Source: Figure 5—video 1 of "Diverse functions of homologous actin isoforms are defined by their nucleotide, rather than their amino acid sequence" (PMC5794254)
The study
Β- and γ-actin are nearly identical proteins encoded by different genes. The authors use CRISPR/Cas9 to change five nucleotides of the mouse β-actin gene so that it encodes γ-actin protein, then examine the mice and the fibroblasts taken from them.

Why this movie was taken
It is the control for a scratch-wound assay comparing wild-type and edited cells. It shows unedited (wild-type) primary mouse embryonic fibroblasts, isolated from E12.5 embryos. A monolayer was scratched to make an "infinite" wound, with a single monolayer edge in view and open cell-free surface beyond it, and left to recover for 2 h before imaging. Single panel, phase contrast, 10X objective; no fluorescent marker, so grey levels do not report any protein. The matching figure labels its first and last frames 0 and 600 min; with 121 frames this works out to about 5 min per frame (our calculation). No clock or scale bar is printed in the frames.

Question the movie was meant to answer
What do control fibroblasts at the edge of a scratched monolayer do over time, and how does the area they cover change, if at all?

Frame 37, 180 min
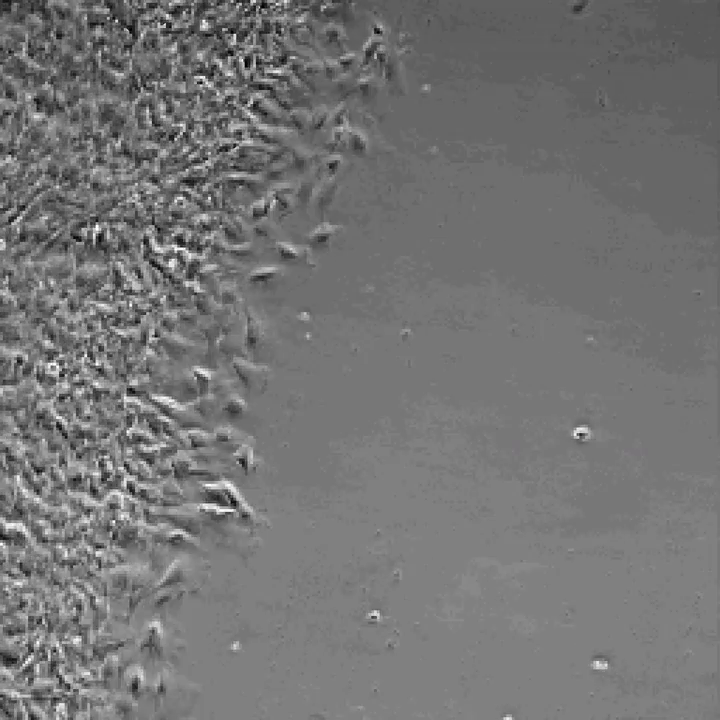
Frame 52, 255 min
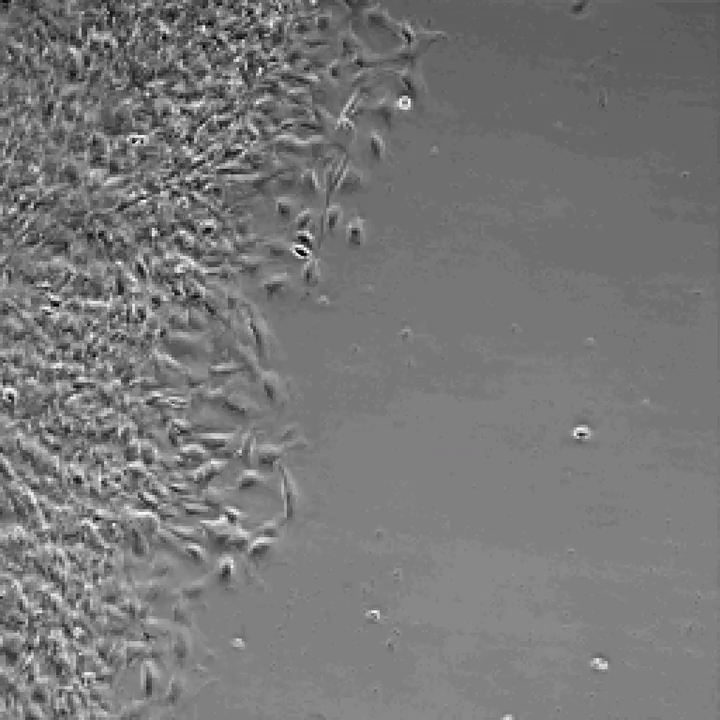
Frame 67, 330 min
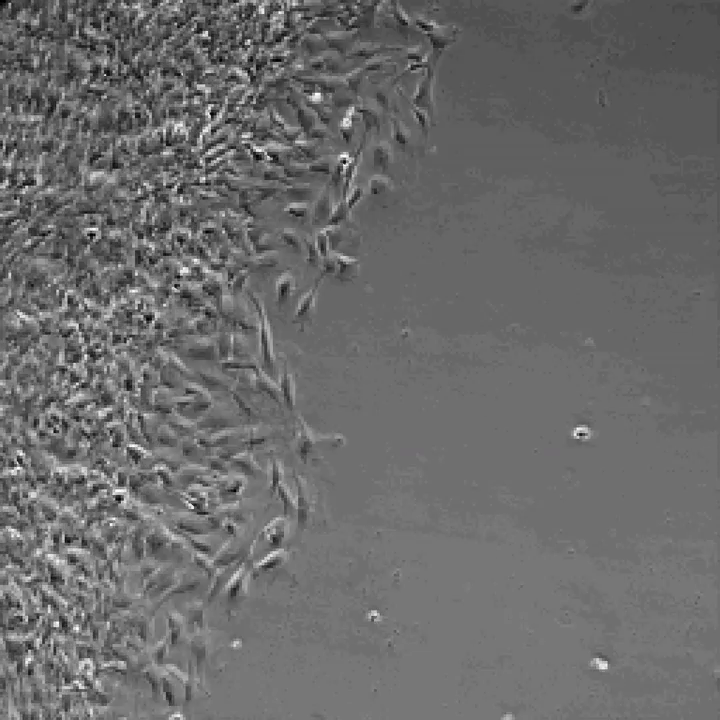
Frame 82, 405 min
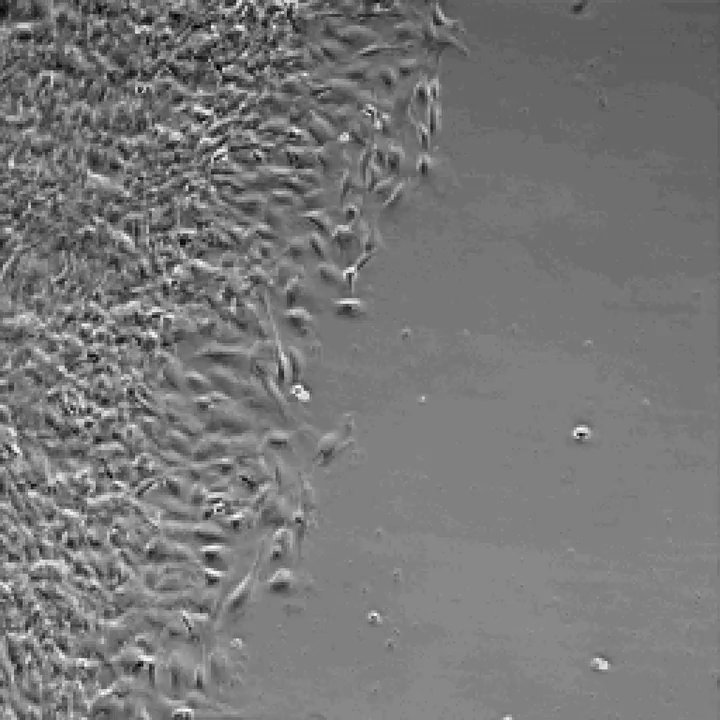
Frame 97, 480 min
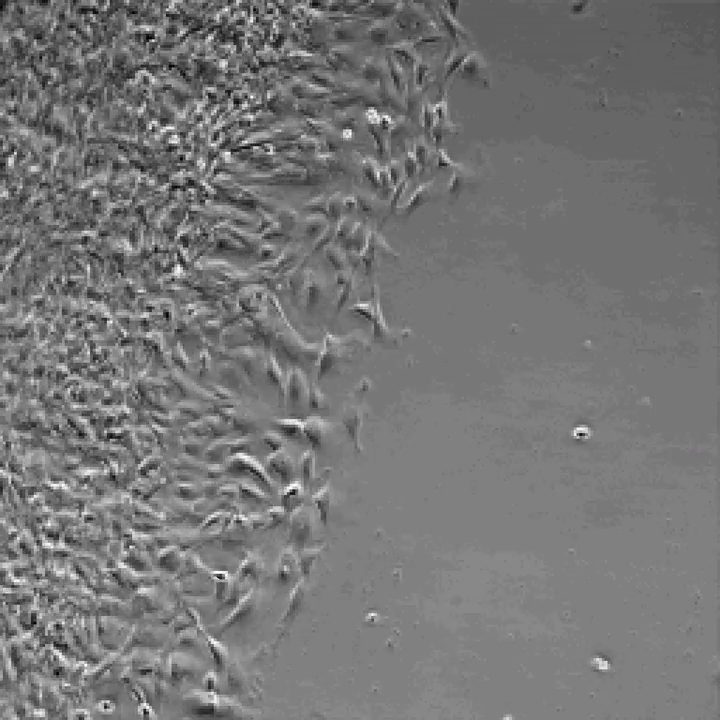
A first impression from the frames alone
A fan-like, splayed alignment pattern seems to emerge inside the sheet as it advances. Early on the upper sheet looks granular with no shared direction. From about 170-255 min its cells look streaked along an oblique axis. From about 445 min elongated cells appear to radiate from one stable focus deep in the upper sheet toward the free edge, and this is still visible at 600 min. Crowded spindle-shaped fibroblasts are known to align with one another like a nematic layer. Inference: outward pulling along a slanted front could combine with this alignment to form a splay or aster-like defect, which would show tension or flow reaching far behind the edge. The notes describe outward drift but no orientational pattern. Early focus changes could hide alignment, so the onset time is uncertain.

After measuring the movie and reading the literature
Fibroblasts fan out behind a wound edge
In one movie of a scratched mouse fibroblast sheet, cells behind the advancing edge become elongated and form a half-fan pointing back to one lasting spot, but it is a single example, its cause is untested, and chance meeting of small aligned cell groups could produce it.

When a fibroblast sheet is scratched, cells at its edge spread into open space. The first reader saw cells behind that edge splay out from one point. The pattern is there, in 1 of the 2 movies and once in it. First, what limits it. A permutation test separates the fan from randomly placed cells (p=0.007, 20-pixel blocks) but not from randomly placed aligned groups 40-60 pixels wide (p=0.07-0.25). The edited movie reaches similar SD scores, of both signs. No second wild-type field exists to test repetition.

What is seen: an automatic search insensitive to horizontal bias places the strongest interior splay at (180,173), in 9 of 9 parameter settings near that point. Cells above the axis turned from no clear direction to +32 degrees; those below turned from +23 to -16. Elongated objects tilted as a fan requires rose from 1 of 7 at frame 13 to 12 of 20 at frame 85, 10 of 13 at 103 and 14 of 19 at 118; at frame 85 only 8 of 20 were radial within 30 degrees and 15 of 20 were closer to horizontal. By angle the fan is established by 300-415 min, though the object counts become clear only late. The earlier oblique streak is weak. Drift, flicker and focus do not explain limbs of opposite slope.

The interpretation is only partly supported. The apex looks deep mainly because the margin moved away; it lies about 65-90 pixels behind the original edge. Deeper tissue barely moves or aligns, so this movie shows no flow far behind the edge, and it cannot measure tension. Winding around the apex is unstable, so a liquid-crystal defect is not demonstrated. Margin normals, flow and extension axis do not produce the splay; a crowded-to-thin texture gradient does so only in part and only late.

My best explanation, at about 40%, is elongation of spreading cells in front of a crowded patch. Against it, the apex is not fixed tissue (0.13-0.14 px/frame), and its texture was unremarkable, 66th percentile, in frames 73-96 before reaching the 95th. Chance meeting of aligned groups is nearly as likely, about 35%.

The paper plots area covered and directionality, not orientation. Figure 5 shows a different wild-type field; Figures 3 and 4 show stained single cells. Radial alignment of embryonic fibroblasts beside a compact interior is already known in confined circles (PMC8478414). What remains new is one unconfined example, of modest interest.

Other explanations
1. Chance arrangement of neighbouring aligned cell groups, or inheritance from earlier streaks (about 35%). For: block null p 0.07-0.25 with 40-60 px groups; 1 fan in 1 field; an oblique patch precedes it; similar SD scores in the edited movie. Against: p=0.007 with cell-sized blocks, and both limbs turn into place over time.
2. True nematic +1 aster or +1/2 defect (about 10%). For: persistent splay of spindle-shaped cells. Against: winding number varies with radius (0, 0, 0, -0.5; bias-corrected 0, 0, +0.5, -0.5) and order on the tissue side is 0.09-0.12.
3. Cells follow local flow (about 7%). Against: upper limb at 32 deg while drifting about -26 deg; lower limb at -16 while drifting +18; flow gives negative splay. Velocities are slow and carry no error bars.
4. Cells orient normal to a curved margin (about 5%). Against: both margin normals give negative splay, -0.01 to -0.05.
5. Focus, drift or compression artefact (about 3%). Against: artefact checks and limbs of opposite slope.

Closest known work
Nearest: PMC8478414 (opened at passages). Rat embryonic fibroblasts confined in circles align radially at the boundary, explained by contractile condensation plus a stiffness difference; it also discusses C2C12 asters. Same: embryonic fibroblasts radially elongated beside a compact interior. Different: confined, near-static circles, many patterns. Left as new: only one half-fan in an unconfined, advancing fibroblast sheet.
PMC4109844 (opened at passages): stretching and directional movement propagate backward from a wound edge; velocity-based, no fan.
PMC7481772 (opened at passages): fibroblast nuclei orient orthogonal to a gap under vibration that enhances migration; no splay.
PMC10372565 (opened at passages): fibroblasts on ridges imposing +1/-1 defects.
PMC11459176 and PMC8767198 (search openings only): modelled flow-aligned nematic order; predicted defects in confined spindle-shaped cells.
My ten searches returned no fan behind an unconfined fibroblast wound edge; that is a limited search.

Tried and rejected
SD score as proof of significance (rejected: edited movie reaches +4.1 and -3.9 SD). A nearly immobile anchoring knot (rejected: apex tissue drifts 0.13-0.14 px/frame). Raw horizontal order as evidence (debris also reads horizontal). Whole-map splay maxima including the margin (dominated by edges). Winding number (radius-dependent). Margin normal, flow direction and extension axis as sources of the splay (all zero or negative late). Deep-sheet response (no motion or order above background). PIV outside dense tissue (spurious vectors).

